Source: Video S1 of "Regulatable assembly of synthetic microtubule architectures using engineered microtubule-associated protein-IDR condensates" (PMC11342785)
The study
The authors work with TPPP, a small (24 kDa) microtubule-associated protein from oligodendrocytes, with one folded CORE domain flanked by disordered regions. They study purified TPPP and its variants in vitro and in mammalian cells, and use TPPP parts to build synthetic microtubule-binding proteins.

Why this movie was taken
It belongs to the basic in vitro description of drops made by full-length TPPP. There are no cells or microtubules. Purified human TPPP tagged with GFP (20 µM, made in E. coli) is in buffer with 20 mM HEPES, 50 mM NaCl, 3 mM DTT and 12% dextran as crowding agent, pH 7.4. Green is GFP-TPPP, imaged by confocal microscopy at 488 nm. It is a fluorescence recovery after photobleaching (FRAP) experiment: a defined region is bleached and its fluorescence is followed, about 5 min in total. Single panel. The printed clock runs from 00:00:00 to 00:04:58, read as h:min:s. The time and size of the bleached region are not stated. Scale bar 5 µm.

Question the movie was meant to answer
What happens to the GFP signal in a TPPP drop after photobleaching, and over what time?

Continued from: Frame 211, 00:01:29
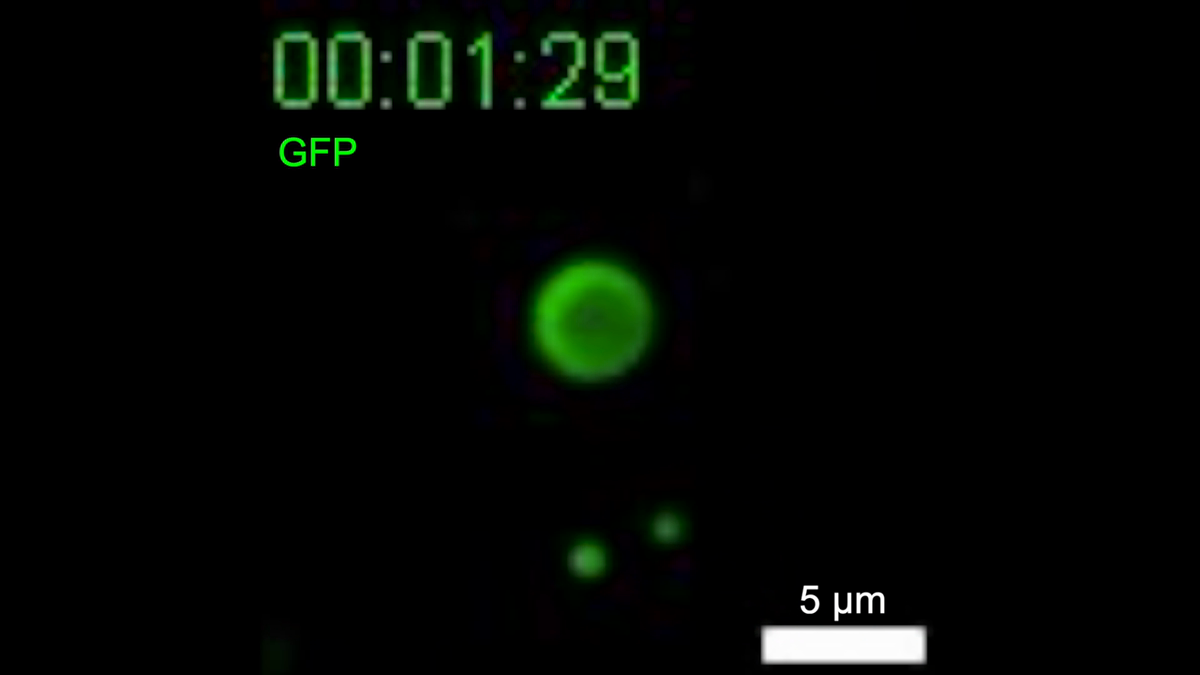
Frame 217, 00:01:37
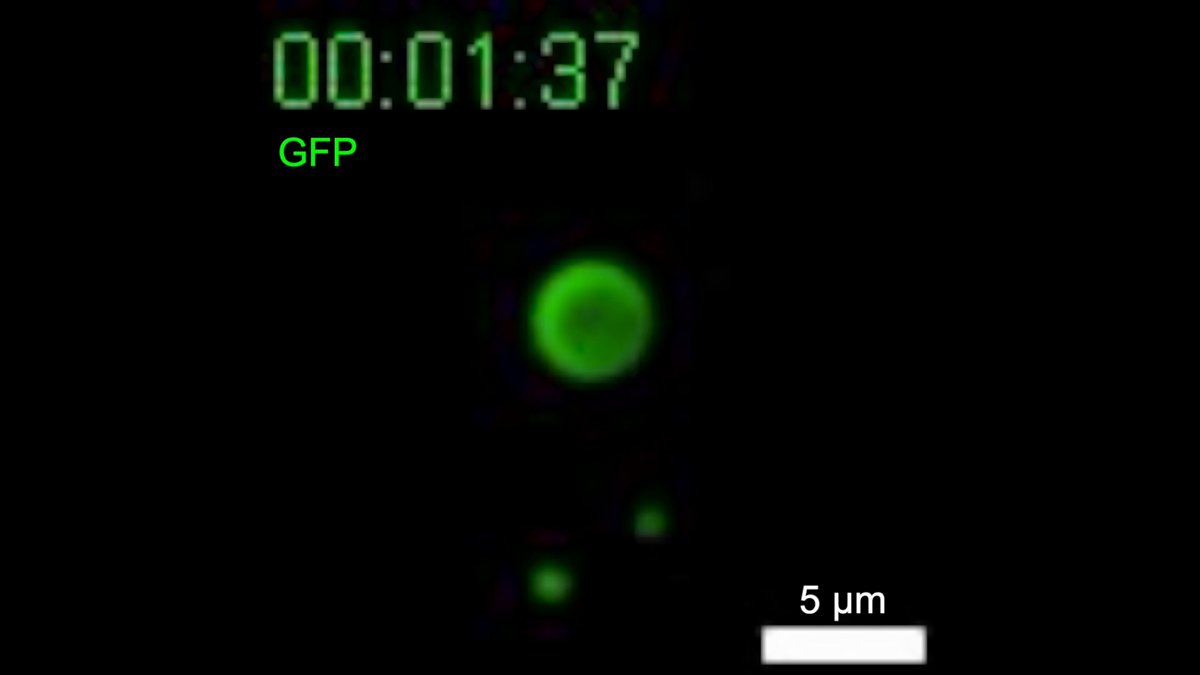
TPPP in the large drop is recovering slowly. About 95 s after bleaching the core is still darker than the rim, but it has brightened by about 4% in 8 s, slightly beyond flicker, and now stands at about 55% of the thick shell's brightness. The change continues a gradual rise and is too small to show by itself where the fluorescent TPPP comes from.

The shared flow seems weaker, leaving the Brownian motion of the two remaining small TPPP condensates more visible. Each steps backward at least once, by up to roughly 0.5–1 µm in 2 s, and they end only about 1.3 and 0.6 µm from where they started. Such wandering suggests a diffusion coefficient of a few hundredths of a µm²/s, plausible for a sub-micrometre body in viscous dextran. Both still end somewhat further along the earlier direction, so the flow may have slackened without stopping.

The pair has moved apart, from about 2.6 to 3.5 µm, so the earlier approach did not lead to contact. The nearer one remains over 4 µm from the large drop's edge, and the third has left view, so fusion remains untested.

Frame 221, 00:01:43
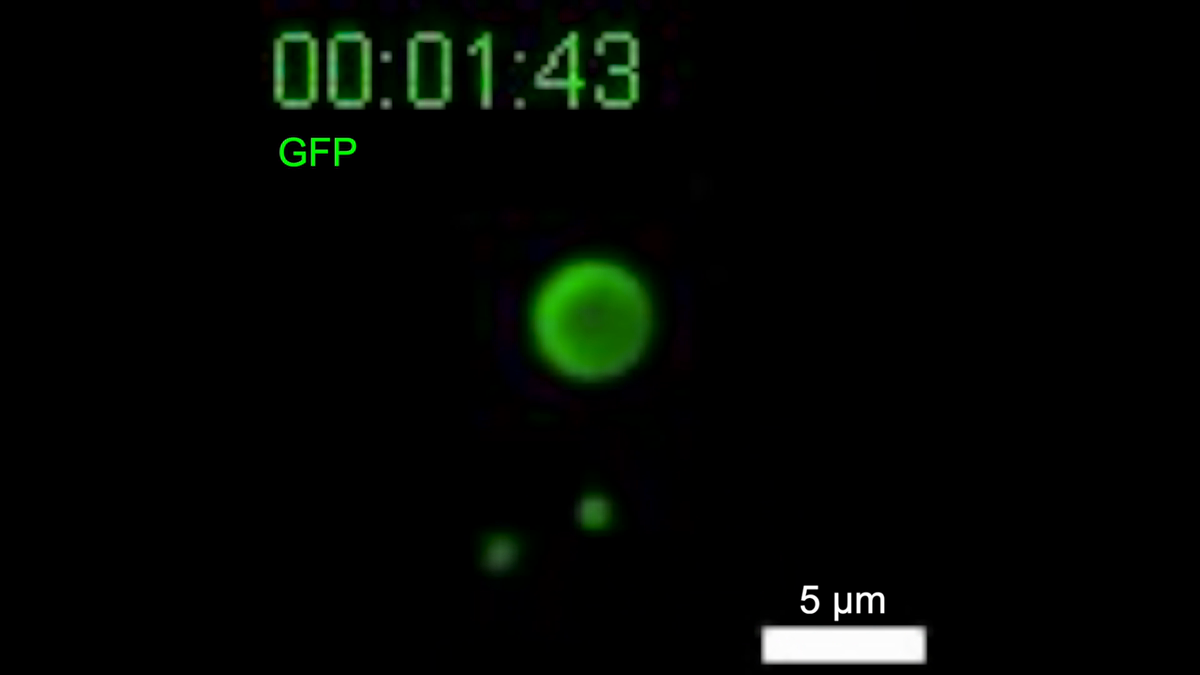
TPPP in the large drop still mixes too slowly to erase the bleach. About 101 s after bleaching, the core remains darker than the rim, and their contrast changes no more than flicker.

Outside, the two small TPPP condensates are again clearly carried by a shared flow. Each travels about 1.8 µm in 6 s (0.3 µm/s), and their steps match in direction and size, slow at first and then faster. Independent Brownian motion would not produce such paired steps, and the large drop stays put, so stage drift is not the cause. The flow is probably unsteady, with Brownian motion adding a small relative shift that brings the pair from about 3.5 to 3.1 µm apart. One dims and recovers while the other brightens, so their movements through the focal plane still differ.

The nearer condensate is mostly passing alongside the large drop, about 4 µm from its edge, and no contact or fusion occurs.

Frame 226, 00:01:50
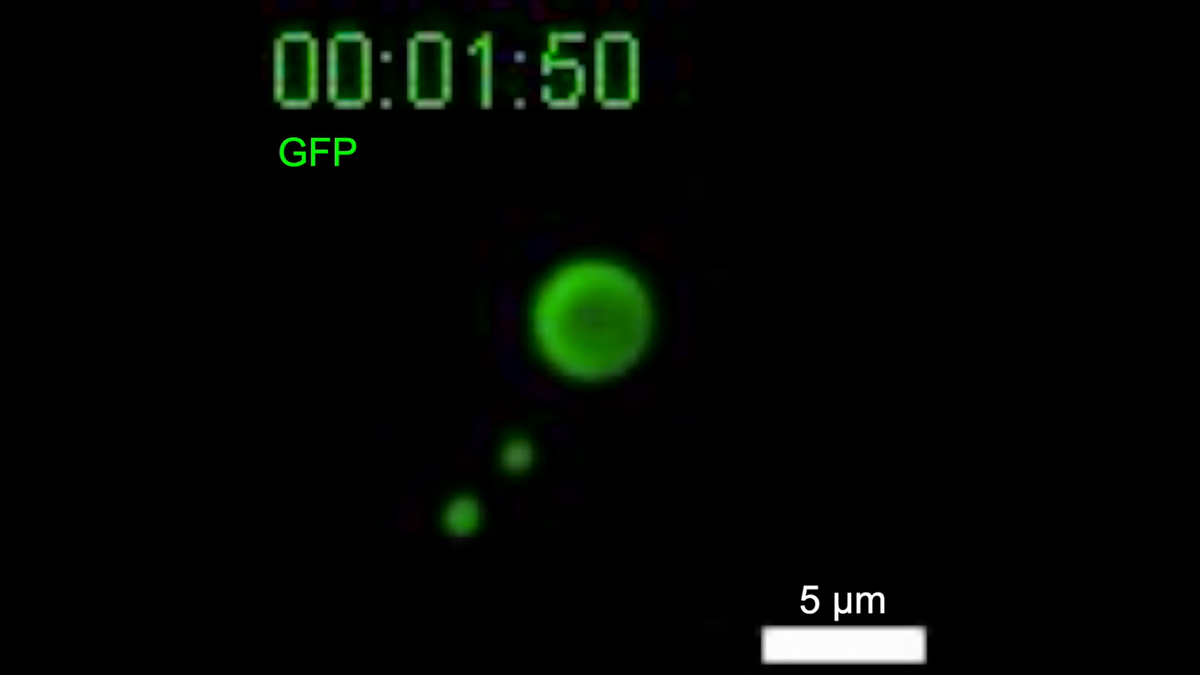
TPPP in the large drop remains poorly mobile: about 108 s after bleaching, the core is still darker than the rim, the thick shell is still brightest, and core and rim each gain only about 2% in 7 s, so their contrast barely changes.

Outside, both small TPPP condensates keep drifting the same way at every step, which supports the shared flow. They no longer keep pace, however: the one nearer the large drop covers about 2.9 µm in 7 s (0.4 µm/s), the other only about 1.6 µm. Brownian motion could produce a difference this large, though so could flow that varies with position or with height above the glass. The pair closes from about 3.1 to 2.5 µm. The trailing-off and partial return of signal in one, and brightening of the other, again probably reflect focus.

The nearer condensate is now about 3 µm from the large drop's edge, down from 4 µm, so it is approaching as well as passing alongside. Nothing has touched, so whether these bodies can fuse is still unknown.

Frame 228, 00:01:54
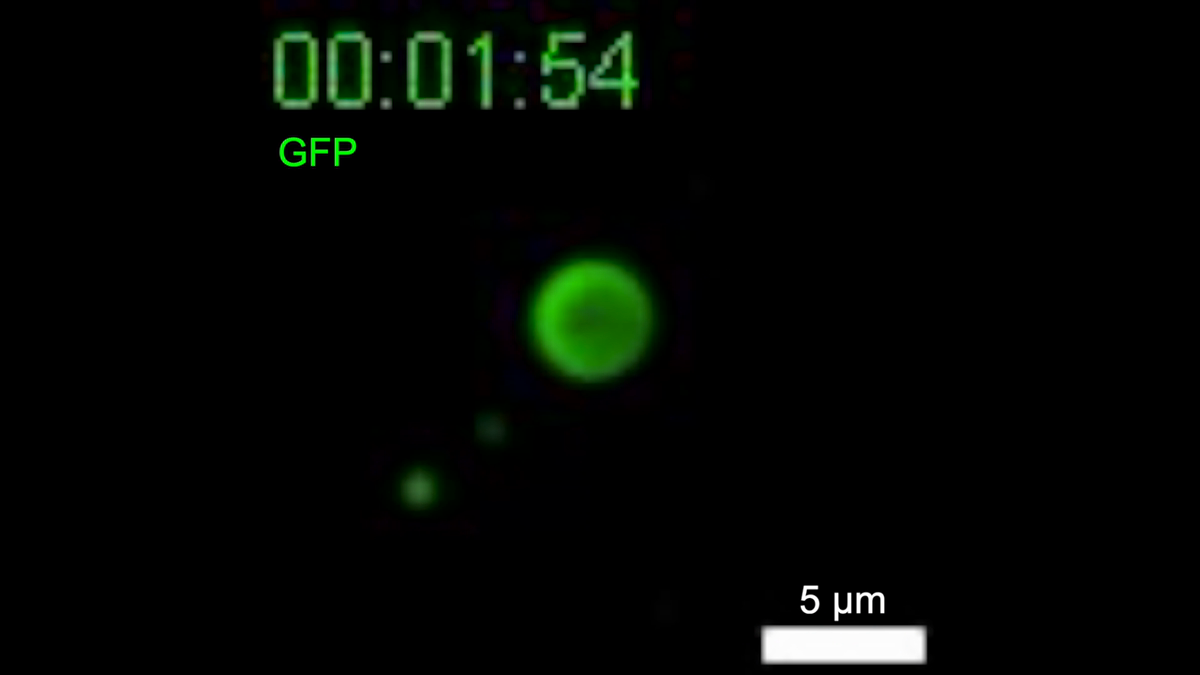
TPPP in the large drop remains poorly mobile about 112 s after bleaching. The core is still darker than the rim, the thick shell is still brightest, and the small differences are within flicker, so these 4 s do not refine the diffusion estimate.

Outside, the shared flow still carries both small TPPP condensates, but their speeds have swapped. The one nearer the large drop now covers about 1.1 µm (0.3 µm/s) and the other about 1.6 µm (0.4 µm/s), widening the pair from about 2.5 to 2.9 µm. A lasting difference in flow between their positions would not easily reverse the order, so Brownian motion on top of the flow now seems the likelier cause. Both fade progressively, the nearer one almost to nothing, while the large drop stays sharp; they are probably leaving the focal plane rather than dissolving.

The nearer condensate is passing alongside, about 2.7 µm from the large drop's edge and hardly closer, while the other moves away. Neither makes contact, so fusion has still not been tested.

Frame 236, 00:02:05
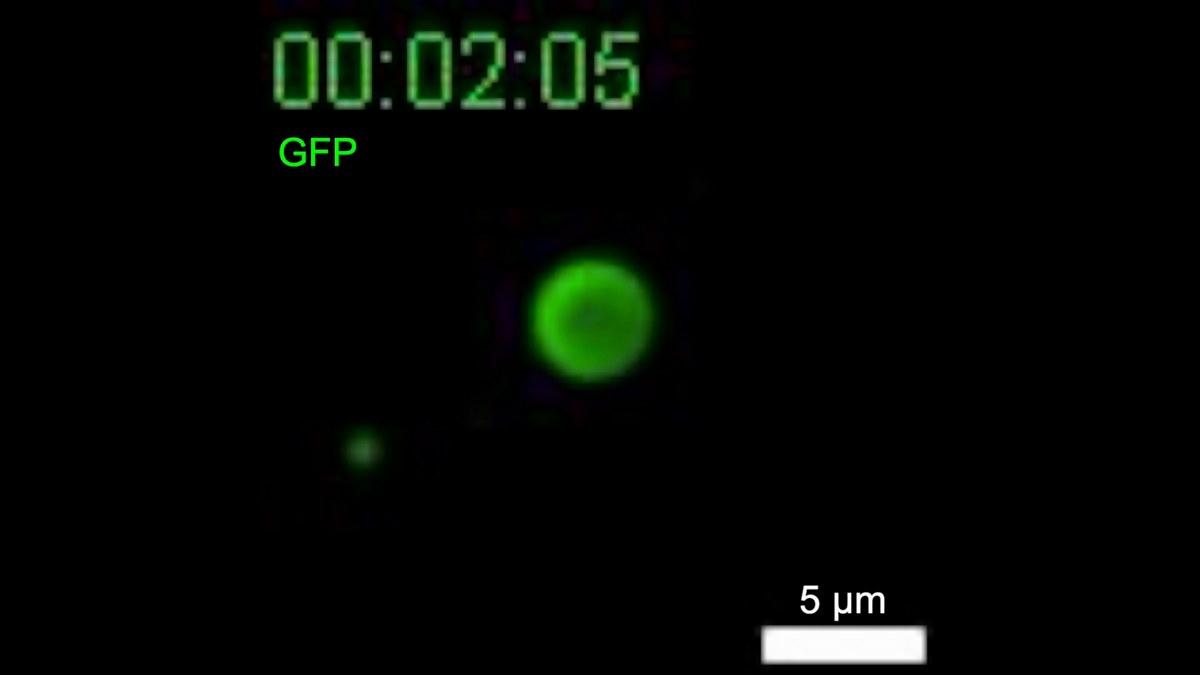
TPPP is slowly filling the bleached core. About 123 s after bleaching, the core is still darker than the rim, but it has brightened by about 4% in these 11 s, beyond flicker, to about 44% of its pre-bleach signal. The longer comparison is clearer: since 27 s the core has risen from about 48% to 58% of the thick shell's brightness, and the border beside that shell has moved inward by about 0.1 µm. That is slow inward mixing. At 0.003 µm²/s, TPPP would spread roughly 0.9 µm in this time, enough to shade the core without erasing it. A network with some mobile and some trapped TPPP could look similar. The shell has not dimmed in exchange, so supply from outside this plane probably contributes as well.

Outside, the farther small condensate nearly stalls for 4 s, then moves about 2 µm in the next 7 s (roughly 0.3 µm/s), which fits unsteady flow plus Brownian motion. It dims and partly brightens again, while the nearer one fades away without visible contact with the large drop, probably by leaving focus. The remaining condensate is now about 6 µm from the drop's edge, so fusion is still untested.

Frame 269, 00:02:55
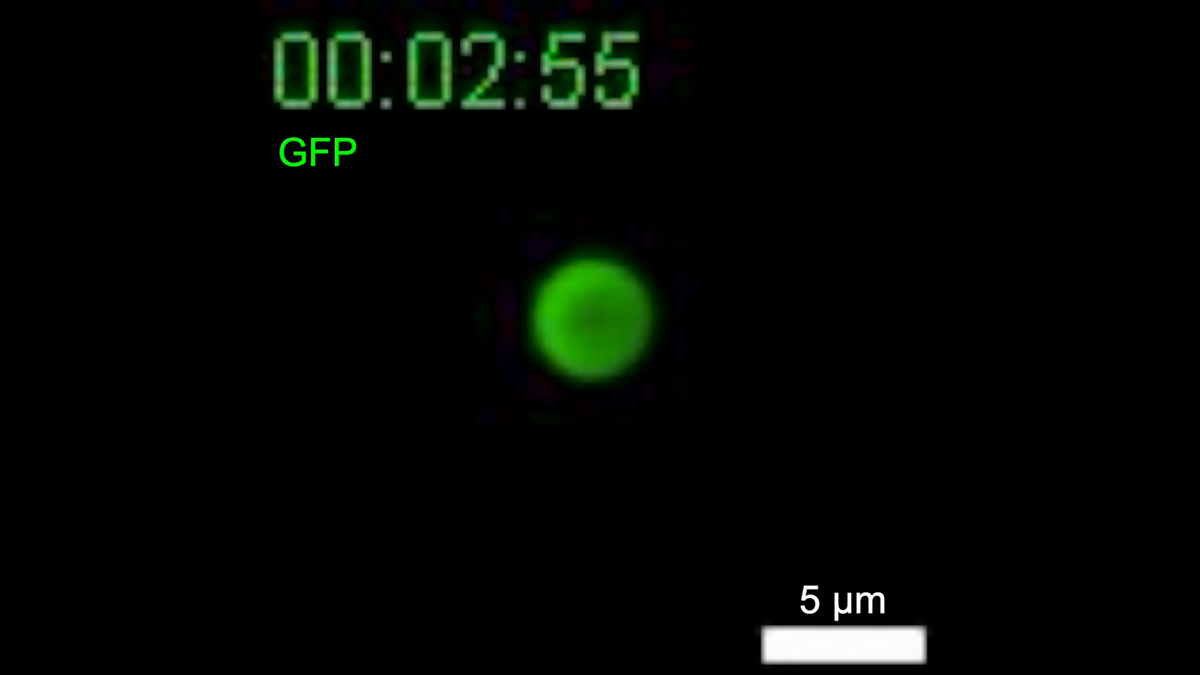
TPPP keeps mixing inward in the large drop. Over the last 50 s the core has brightened from about 44% to 51% of its pre-bleach signal and from 58% to 67% of the thick shell's brightness, and the dark zone has shrunk, its border beside that shell moving in by nearly another 0.1 µm. The change is gradual. Imaging bleaching would dim core and rim roughly in proportion, so it would not even them out.

Unbleached TPPP is probably diffusing in from the shell while bleached TPPP moves out. The thick shell has nearly stopped brightening but has not dimmed, and the thinner side is still gaining, so supply from the dilute phase, or from less bleached layers above and below, probably contributes too. The fading of the lopsided pattern, bright on one side and dark on the other, corresponds to diffusion at roughly 0.002–0.003 µm²/s. Much of the TPPP therefore seems mobile, weakening the idea of a mostly trapped, gelled network, though a trapped fraction remains possible.

The last small condensate drifted out of view without touching the drop, so fusion did not cause this recovery.

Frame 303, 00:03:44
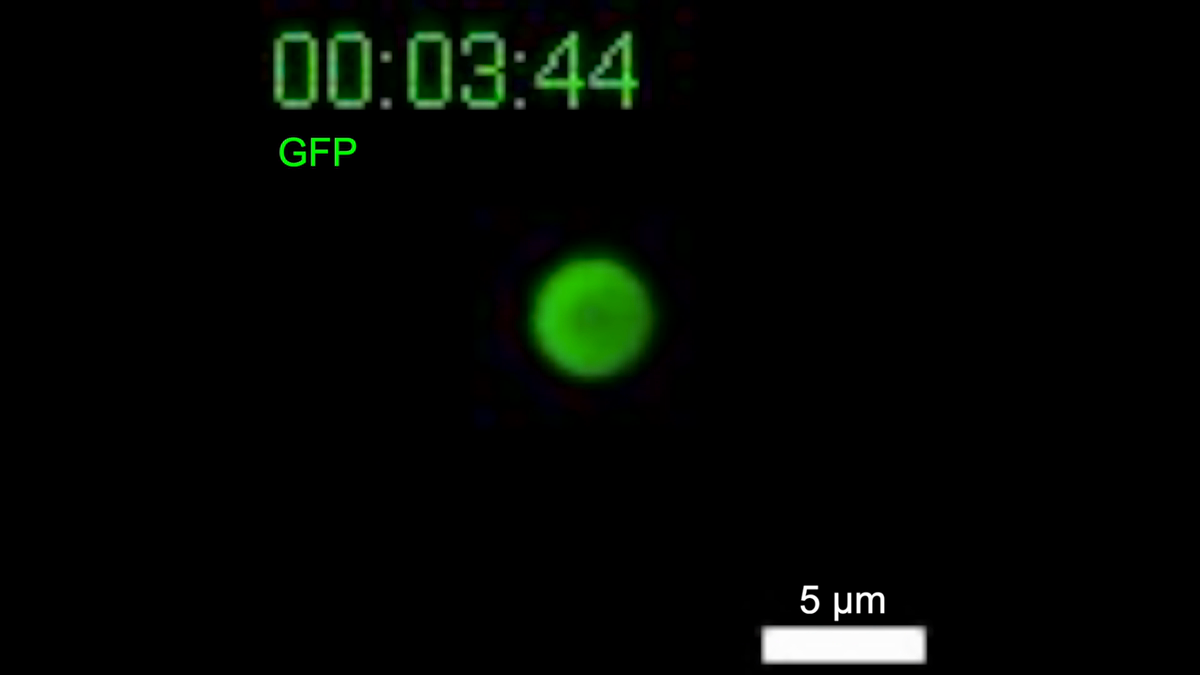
TPPP keeps evening out inside the large drop, slightly more slowly than before. By about 222 s after bleaching, the core has risen to about 57% of its pre-bleach signal, and it is still roughly a quarter dimmer than the thick shell, compared with a third dimmer 49 s earlier. Some slowing is expected, because the net inward movement of fluorescent TPPP falls as the difference between core and rim shrinks.

The shadow that remains is lopsided, because the bleach was off centre and left one side brighter. To erase it, TPPP must cross the whole drop, which at 0.002–0.003 µm²/s should take a time constant of about 4–6 min. The remnant therefore needs no trapped TPPP, although a small trapped fraction cannot be excluded.

The thick shell now holds a steady brightness while the thinner side and core still gain, so whatever it passes inward is being matched by supply from solution or from above and below. The whole section is at about 81% of its original signal, so it is not fully recovered. The drop keeps its outline, and no small condensate is seen reaching it.

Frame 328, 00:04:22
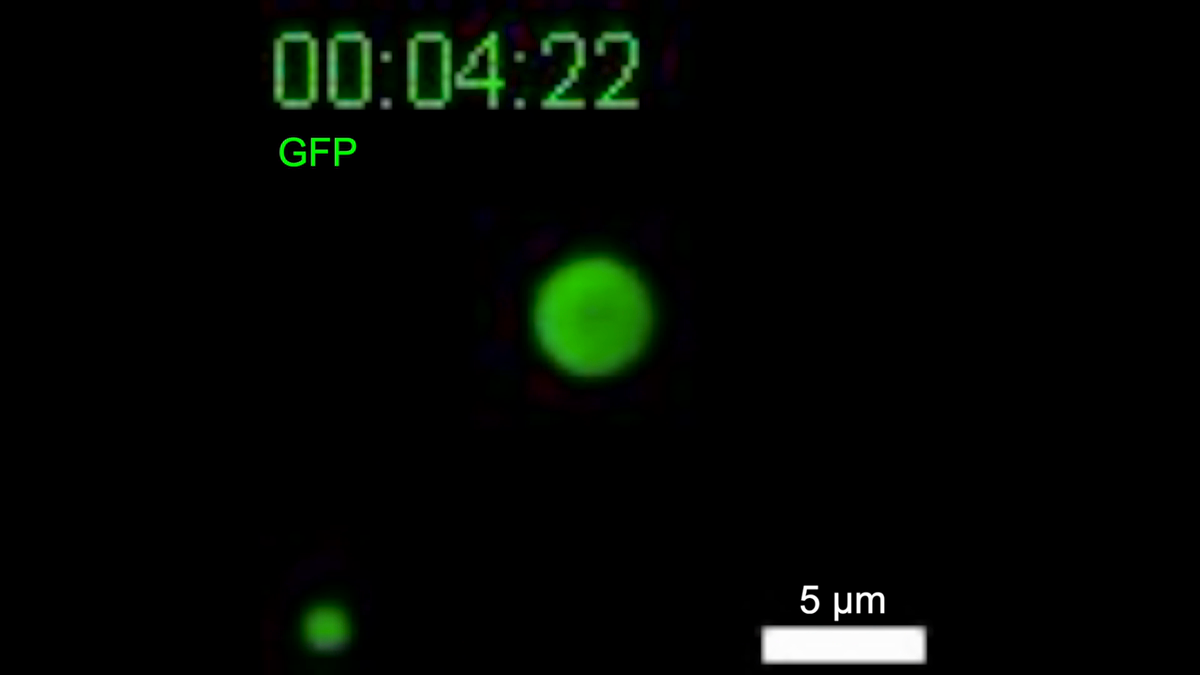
TPPP is still filling the core of the large drop. By about 260 s after bleaching, the core has risen to about 62% of its pre-bleach signal, six points more than 38 s ago and well beyond flicker, yet it remains nearly a fifth dimmer than the thick shell. The shell has stopped gaining and may be starting to lose signal, as expected when TPPP passes from it into the core. The lopsided remnant keeps fading at a pace that fits 0.002–0.003 µm²/s, so the drop behaves more like a very viscous liquid than a rigid gel, with no large trapped fraction required.

A new TPPP condensate, about 1.3 µm across, enters and moves roughly 1.6 µm in 6 s, so bodies in solution are still mobile. Its brightness lies between that of the large drop's core and shell, well below the large drop before bleaching, although it was never in the bleach. Its small size and focus probably lower its signal, so it cannot serve as a reference for full recovery. It stays nearly 11 µm from the large drop's edge, so fusion plays no part.

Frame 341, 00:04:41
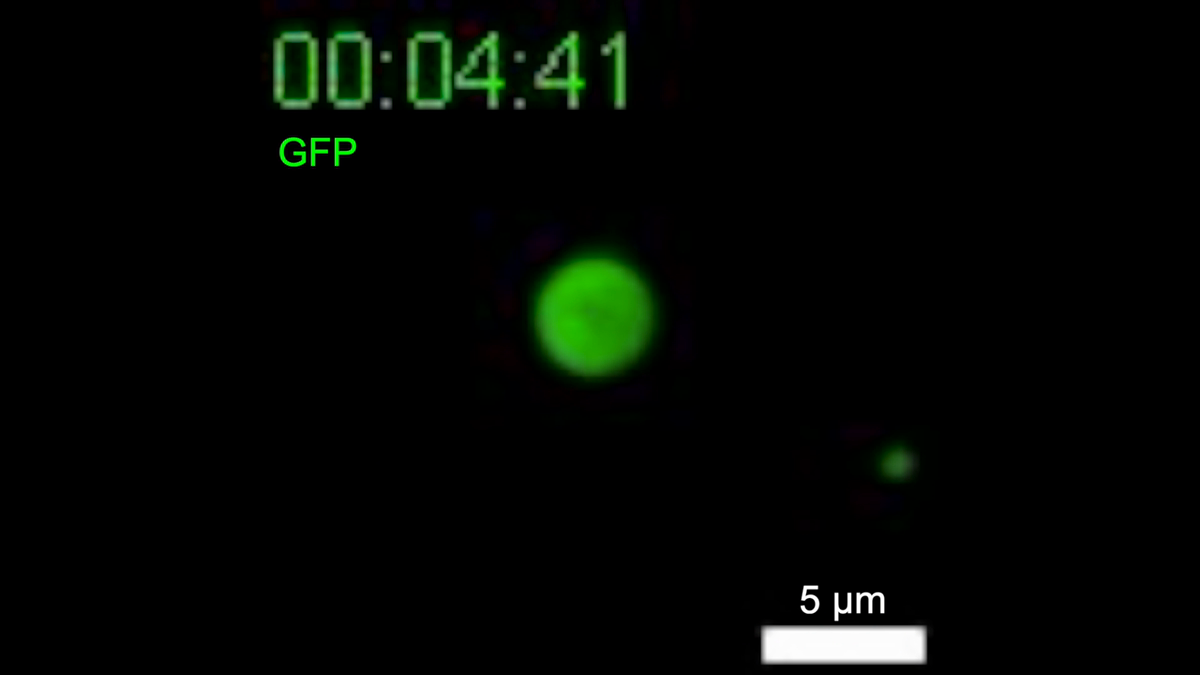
TPPP in the large drop is still evening out, about 279 s after bleaching. The core gains only about one point in 19 s, close to flicker, but with the thick shell slipping slightly its deficit narrows from nearly a fifth to about 15%. The drop's total signal has stopped rising, at about 82% of the pre-bleach level, while the contrast inside it still falls, so internal redistribution of TPPP is now more evident than net gain. The remaining shadow could be slow mixing nearing completion or a small trapped fraction. The drop's nearly unchanged outline gives no sign of growth or dissolution.

In the solution, the larger condensate travels mostly at about 0.2–0.4 µm/s and leaves the field. A smaller, dimmer condensate then enters from the opposite side and advances roughly 0.8 µm in 2 s, in much the same direction. That agreement supports the shared flow suggested earlier. The newcomer is still about 8 µm from the large drop's edge, so no fusion has occurred.

